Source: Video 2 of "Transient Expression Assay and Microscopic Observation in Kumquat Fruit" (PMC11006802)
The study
A methods paper. The authors inject Agrobacterium (strain GV3101, mixed with a P19 strain to limit gene silencing) carrying fluorescent protein constructs into harvested kumquat fruit (Fortunella crassifolia), and about five days later image living fruit cells by confocal microscopy. Their main example is an actin marker, GFP-Lifeact; this movie shows a different structure, the Golgi.

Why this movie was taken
It illustrates an optional step in which fruit tissue is partly digested with cell wall enzymes to release cells or protoplasts (cells without walls) for observation. It shows a citrus fruit protoplast. Green is taken to be the fluorescent Golgi label, but the paper does not name the construct; grey appears to be a transmitted-light image. Single panel, 45 frames. The protocol uses a Leica SP8 with a 63× oil lens. No clock or scale bar is visible in the two frames checked, and the frame interval, scale and whether the focal plane was held constant are not stated.

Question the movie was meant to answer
How are the Golgi bodies distributed in a living fruit protoplast, and what, if anything, do they do over time?

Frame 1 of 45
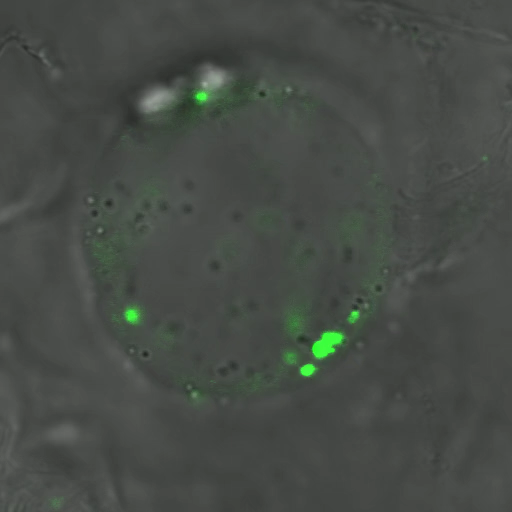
The rounded cell is a kumquat fruit protoplast, its smooth outline fitting a cell whose wall has been digested away. Without a wall it cannot hold real turgor, so osmotic balance with the medium and membrane tension set its shape. A large, nearly featureless interior, probably the central vacuole, leaves the cytoplasm as a thin layer beneath the membrane. In plants generally, the Golgi is not one ribbon by the nucleus but many separate stacks, which sort and modify proteins and wall polysaccharides and are carried along actin by myosin XI motors; in kumquat fruit cells, stacks labelled with ST-GFP moved rapidly (PMC8325690). The movie asks how such stacks are arranged here and whether they still travel after wall removal.

At this moment the presumed Golgi marker is very unevenly distributed. The strongest bodies crowd together in one stretch of the cortex, with isolated ones elsewhere along the rim, which fits organelles confined to peripheral cytoplasm. The largest body is lobed and its signal is saturated, so it could be several touching stacks or an aggregate of overexpressed marker. Weak, diffuse label in the cortical layer may be marker in the ER or cytosol, or autofluorescence. Blurred patches over the vacuole are probably bodies in cytoplasm above or below focus. Small unlabelled granules, perhaps lipid droplets or other organelles, offer an independent readout of cytoplasmic motion. One frame cannot show movement.

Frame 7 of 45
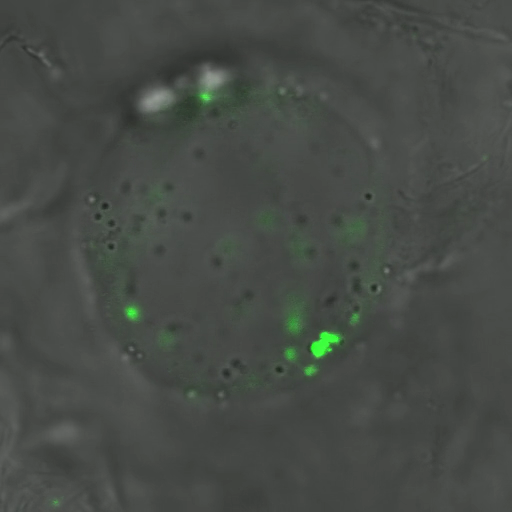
The protoplast is still moving small cargo through its cytoplasm, but the presumed Golgi bodies hardly travel. The large cluster and the solitary body on the opposite flank stay put, with only slight shifts. Meanwhile the unlabelled granules rearrange: several change positions along both flanks, and what looks like one granule slips past the inner side of the cluster and continues along the cortex. Stepwise progress in one direction would fit actomyosin transport better than random jiggling, though it is only one track and bulk cytoplasmic flow remains possible. The labelled bodies may be tethered, for example to ER or cortical actin, or too aggregated to be carried.

Changes in marker strength should not be read as Golgi gain or loss. Bodies beside the cluster fade while blurred patches over the vacuole strengthen, and some rim granules switch from dark to bright. Together these suggest a small change of focus or cell height; uniform bleaching would not brighten the patches.

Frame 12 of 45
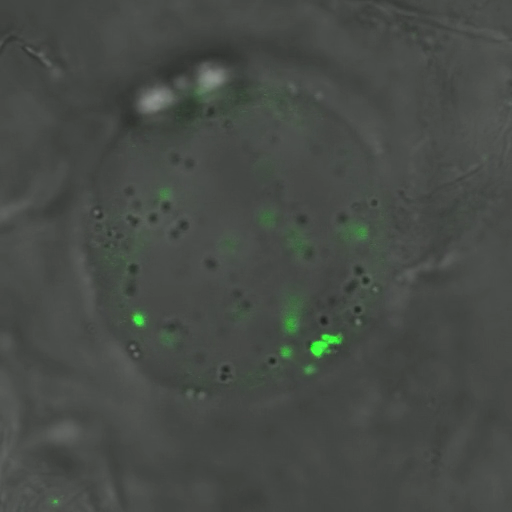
The Golgi-labelled bodies are not all fixed: the solitary body on the flank opposite the cluster creeps along the cortex in small steps, all in roughly one direction, so my earlier remark that labelled bodies hardly travel now applies mainly to the cluster. Such slow, persistent drift could be weak myosin-driven transport or carriage by moving cytoplasm or ER. The unlabelled granules next to it regroup more freely, spreading into new arrangements within a few frames, so mobility differs between organelles in the same cortical layer.

The cluster stays anchored, but its round and elongated lobes become more distinct. This favours several touching bodies over one solid mass, although slight defocus of a saturated signal could also reveal the gap.

Labelled bodies on both upper flanks sharpen, while one at the far pole and one beside the cluster fade out. Movement in depth or a focus change probably explains this better than Golgi assembly or loss.

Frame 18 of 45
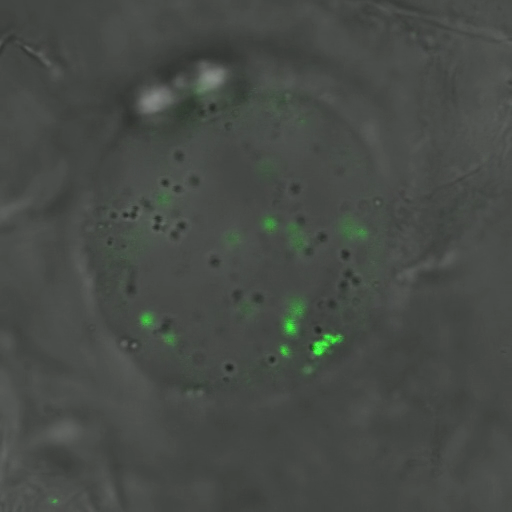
The protoplast appears to carry labelled cargo at two very different speeds. A small labelled body appears over the vacuole and in one frame advances about 8% of the cell's width. One frame later a faint speck lies an equal, nearly straight step further on, but it carries no clear marker signal, so only the first step is secure. The body is sharp while its neighbours are blurred, so it lies at a different depth, and its jagged image fits motion during scanning. A Golgi stack riding actin through a cytoplasmic strand could travel like this, and an unlabelled granule probably runs inward at a comparable pace at the end of the interval. A particle floating outside the cell is still possible.

The larger bodies barely travel. The solitary one shifts inward from the rim and dims, but overshoots and partly returns, so I would soften my earlier "persistent drift": passive carriage looks at least as likely as motor transport. Nearby unlabelled granules again regroup faster.

The anchored cluster now resolves into several small lobes, strengthening the case for touching bodies, whether stacks or marker aggregates. Nearby blurred patches sharpen while others fade, so continuing changes in depth or focus explain this better than Golgi division.

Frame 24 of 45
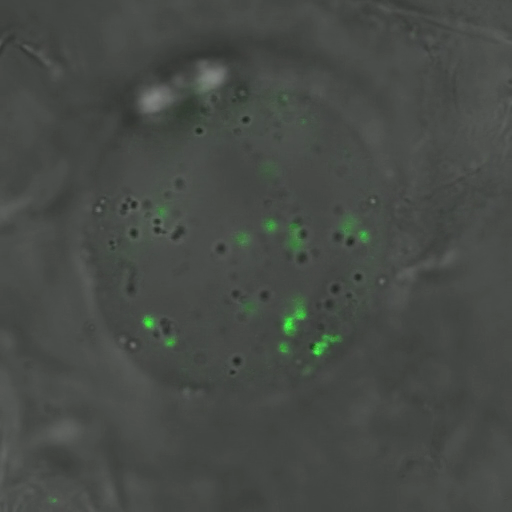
The protoplast sends unlabelled granules on long runs while its labelled bodies only creep. One granule hovers over the vacuole for about three frames, then runs to the upper pole in three nearly equal steps, each 8–9% of the cell's width. A pause followed by a steady run fits myosin-driven travel along actin better than diffusion, though a local stream could do the same. Other granules also reach the pole, and those along the cluster-side flank spread apart, but their identities are uncertain between frames.

Over the vacuole, one blurred Golgi-labelled body creeps about 3% of the cell's width toward its brighter, nearly stationary neighbour, narrowing the gap. A nearby unlabelled granule moves on a different heading, so one uniform drift of the whole cell cannot explain both. On the flank opposite the cluster, another labelled body sharpens, then dims as it slides toward a group of granules, probably moving in depth too. The anchored cluster remains the extreme case of confinement.

The cluster dims while the lower bodies opposite sharpen, so a slight tilt or focus change is likelier than marker loss. Faint rim label near the upper pole now includes tiny puncta, so it was not all diffuse ER or cytosol.

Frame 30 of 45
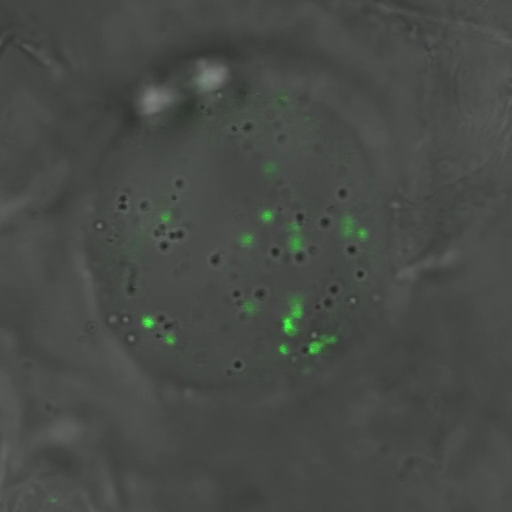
The cell keeps most labelled bodies in place while unlabelled granules move past them. A granule beside the paired blurred bodies over the vacuole appears to overlap them, then one lies on their opposite side two frames after it started, and it mostly jitters there. If this is the same granule, it covered that distance without displacing the bodies, which argues against bulk flow sweeping everything along and favours selective transport or different depths.

One labelled body nearby does change behaviour: the bright member of the pair I called nearly stationary holds still for several frames, then climbs toward the upper pole. Its dimmer partner creeps slightly and sharpens, so their gap stops narrowing; they were probably not converging. In other plant cells, Golgi stacks alternate pauses with actomyosin-driven runs; this modest shift is compatible with that but also with a moving cytoplasmic strand.

The lower cluster and the opposite pair stay anchored. Granules newly visible on the cluster-side upper flank may have entered focus from another depth.

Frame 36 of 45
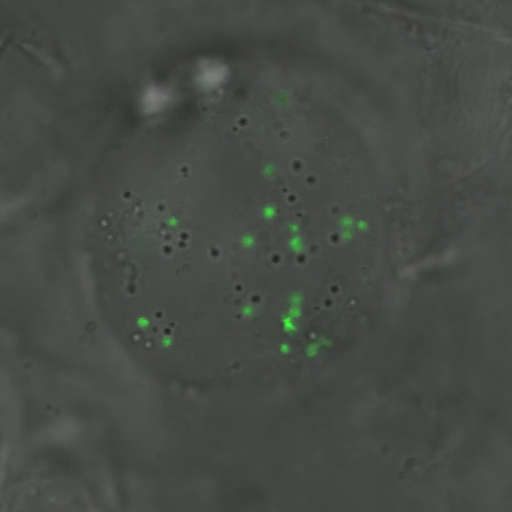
The protoplast still drives cargo in runs and stops, and an unlabelled granule gives another clear example. What appears to be one granule leaves the labelled bodies near the cluster-side flank, speeds up toward the upper pole, covers roughly a quarter of the cell's width in three frames, then halts and drifts back slightly. Part of its path lies within about a granule's width of the one an earlier granule followed to the pole, so the two probably shared a lasting route. A second granule hovers for several frames, then in the last step probably jumps in nearly the same direction to a spot close behind. A reused route with stop-and-go timing fits myosin-driven travel along an actin track or strand better than diffusion, though local flow remains possible.

The Golgi-labelled bodies beside this route barely shift, so transport remains selective or occurs at another depth. Elsewhere, the body on the opposite upper flank edges inward, and the solitary body below it slips slightly outward, so it is not strictly anchored. A blurred rim patch resolves into two bodies while one cluster lobe dims, more likely changes in depth than Golgi division or loss.

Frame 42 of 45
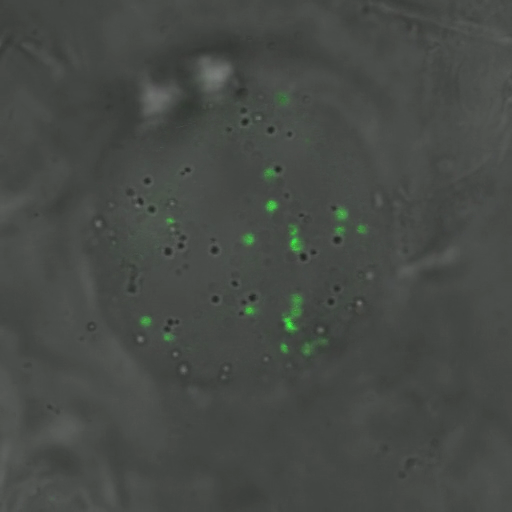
The protoplast now moves unlabelled granules in opposite directions at once, the strongest evidence so far against whole-cell drift. Two granules continue to the upper pole and slow among others gathering there. Another waits near the labelled bodies, then covers a similar route in two quick steps and halts beside a labelled body. Meanwhile, what is probably a single granule heads down to the labelled group just inward of the cluster and disappears there, and another climbs inward from the lower rim in two nearly equal, straight steps, each 8–9% of the cell's width, before stopping. In plant cells, myosins drive such start-and-stop motion along actin; separate local streams could also produce these opposing routes.

The presumed Golgi bodies shift much less. One over the vacuole rises slightly while its upper neighbour settles toward it, and two bodies of the cluster-side flank group edge inward while the third, nearer the rim, does not follow. These differing motions suggest loose confinement rather than rigid anchoring. Granules newly visible at the lower rim and dimming of lower labelled bodies probably reflect changing depth, not organelle formation or loss.

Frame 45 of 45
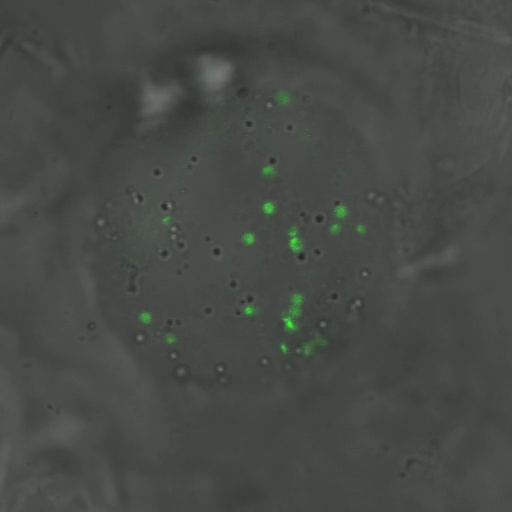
To the end, the protoplast moves unlabelled granules while holding its presumed Golgi bodies within small territories. A granule below the labelled pair on the cluster-side flank slips inward between labelled neighbours, with one long step followed by shorter ones. On the opposite upper flank, several granules advance together toward the upper pole, as a shared actin route or local stream would produce. The granule that had climbed from the lower rim reverses, slips back a little way and dims, probably leaving focus. At the pole, fewer granules remain visible, so the earlier gathering was not lasting; they travelled on or changed depth.

Over the vacuole, the paired bodies I described as drawing together now separate slightly, so that approach was back-and-forth wandering. Neighbouring bodies shift just as little, and the cluster holds its place.

Overall, the movie shows scattered and clustered bodies, mostly confined, in active cytoplasm. This contrasts with the rapid movement of ST-GFP Golgi in other kumquat fruit cells (PMC8325690). Tethering or aggregated marker could explain this; proving actomyosin transport would need inhibitors, and Golgi identity a named marker.

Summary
The kumquat protoplast appears to hold a thin cytoplasm around a large central vacuole, with presumed Golgi bodies scattered through it. With no clock, frame numbers are the only times. In frame 1 the strongest bodies crowd one stretch of cortex, and others over the vacuole are blurred. Through the movie these blurred bodies steadily narrow and brighten near their original positions, while the cluster dims and the cell outline weakens. Structures outside the cell also gain or lose focus, so the focal plane probably drifted one way, from near mid-cell toward a cytoplasmic layer above or below the vacuole. Much of the apparent redistribution is therefore depth, perhaps with some bleaching, not Golgi formation or migration.

Most labelled bodies only wander locally, apart from one brief, uncertain fast track at frames 13–14. Some unlabelled granules make long runs with pauses, including three steps of 8–9% of the cell's width to the upper pole in frames 21–24, a run partly along the same path in frames 30–33, and runs in opposing directions by frame 42. Other granules hold their places as the labelled bodies do. In plants, myosins on actin drive such runs, but local flow could contribute. Tethering or marker aggregation could explain the confined bodies.

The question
The movie answers this partly. The presumed Golgi consists of separate bodies, some single and some grouped, spread through peripheral cytoplasm and probably the layer over the vacuole, not gathered into one mass. Frames 1 and 12 show the rim population and cluster; frames 24, 36 and 45 show the scattered one. Over time most bodies stay within small territories: from frame 18 on, no followed body moved more than about 2% of the cell's width between frames, while running granules moved about 10%. That comparison does not depend on the frame interval. Rapid Golgi streaming is not established, since frames 13–14 offer only one secure step. This differs from rapid ST-GFP Golgi movement reported in kumquat fruit cells (PMC8325690). The unnamed construct, unknown frame interval and changing depth prevent firm identity, speeds, counts or a three-dimensional map.

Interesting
1. Some unlabelled granules outrun the labelled bodies beside them (frames 16–45), and several follow similar routes to the upper pole. In tobacco leaf cells, Golgi, mitochondria and peroxisomes share similar velocities (PMC4591342), so selective confinement of Golgi would be unusual. Different motors, tethering, depths or aggregated marker could explain it. I am fairly confident of the difference, not its cause. Label actin and lipid droplets, track both cargoes at fixed depth, and compare actin-disrupting and myosin-inhibiting drugs with intact tissue.

2. An elongated, unlabelled structure on the flank opposite the cluster stays in place throughout, blurred in frame 1 and clear by frames 24–45, while granules nearby rearrange. It could be a row of tethered granules or one elongated organelle. I am fairly confident that it persists, but its identity is unknown. Lipid, mitochondrial and plastid markers with depth stacks would help.

3. The saturated mass in frame 1 later looks like a lobed group. It could be touching Golgi stacks, or aggregates caused by overexpression; in Arabidopsis, an overexpressed Golgi golgin made stacks clump (PMC5853478). Falling saturation and depth change also alter its shape, so confidence is low. Compare expression levels, colocalize cis- and trans-Golgi markers, test dispersal with brefeldin A, and use electron microscopy to look for stacked cisternae.

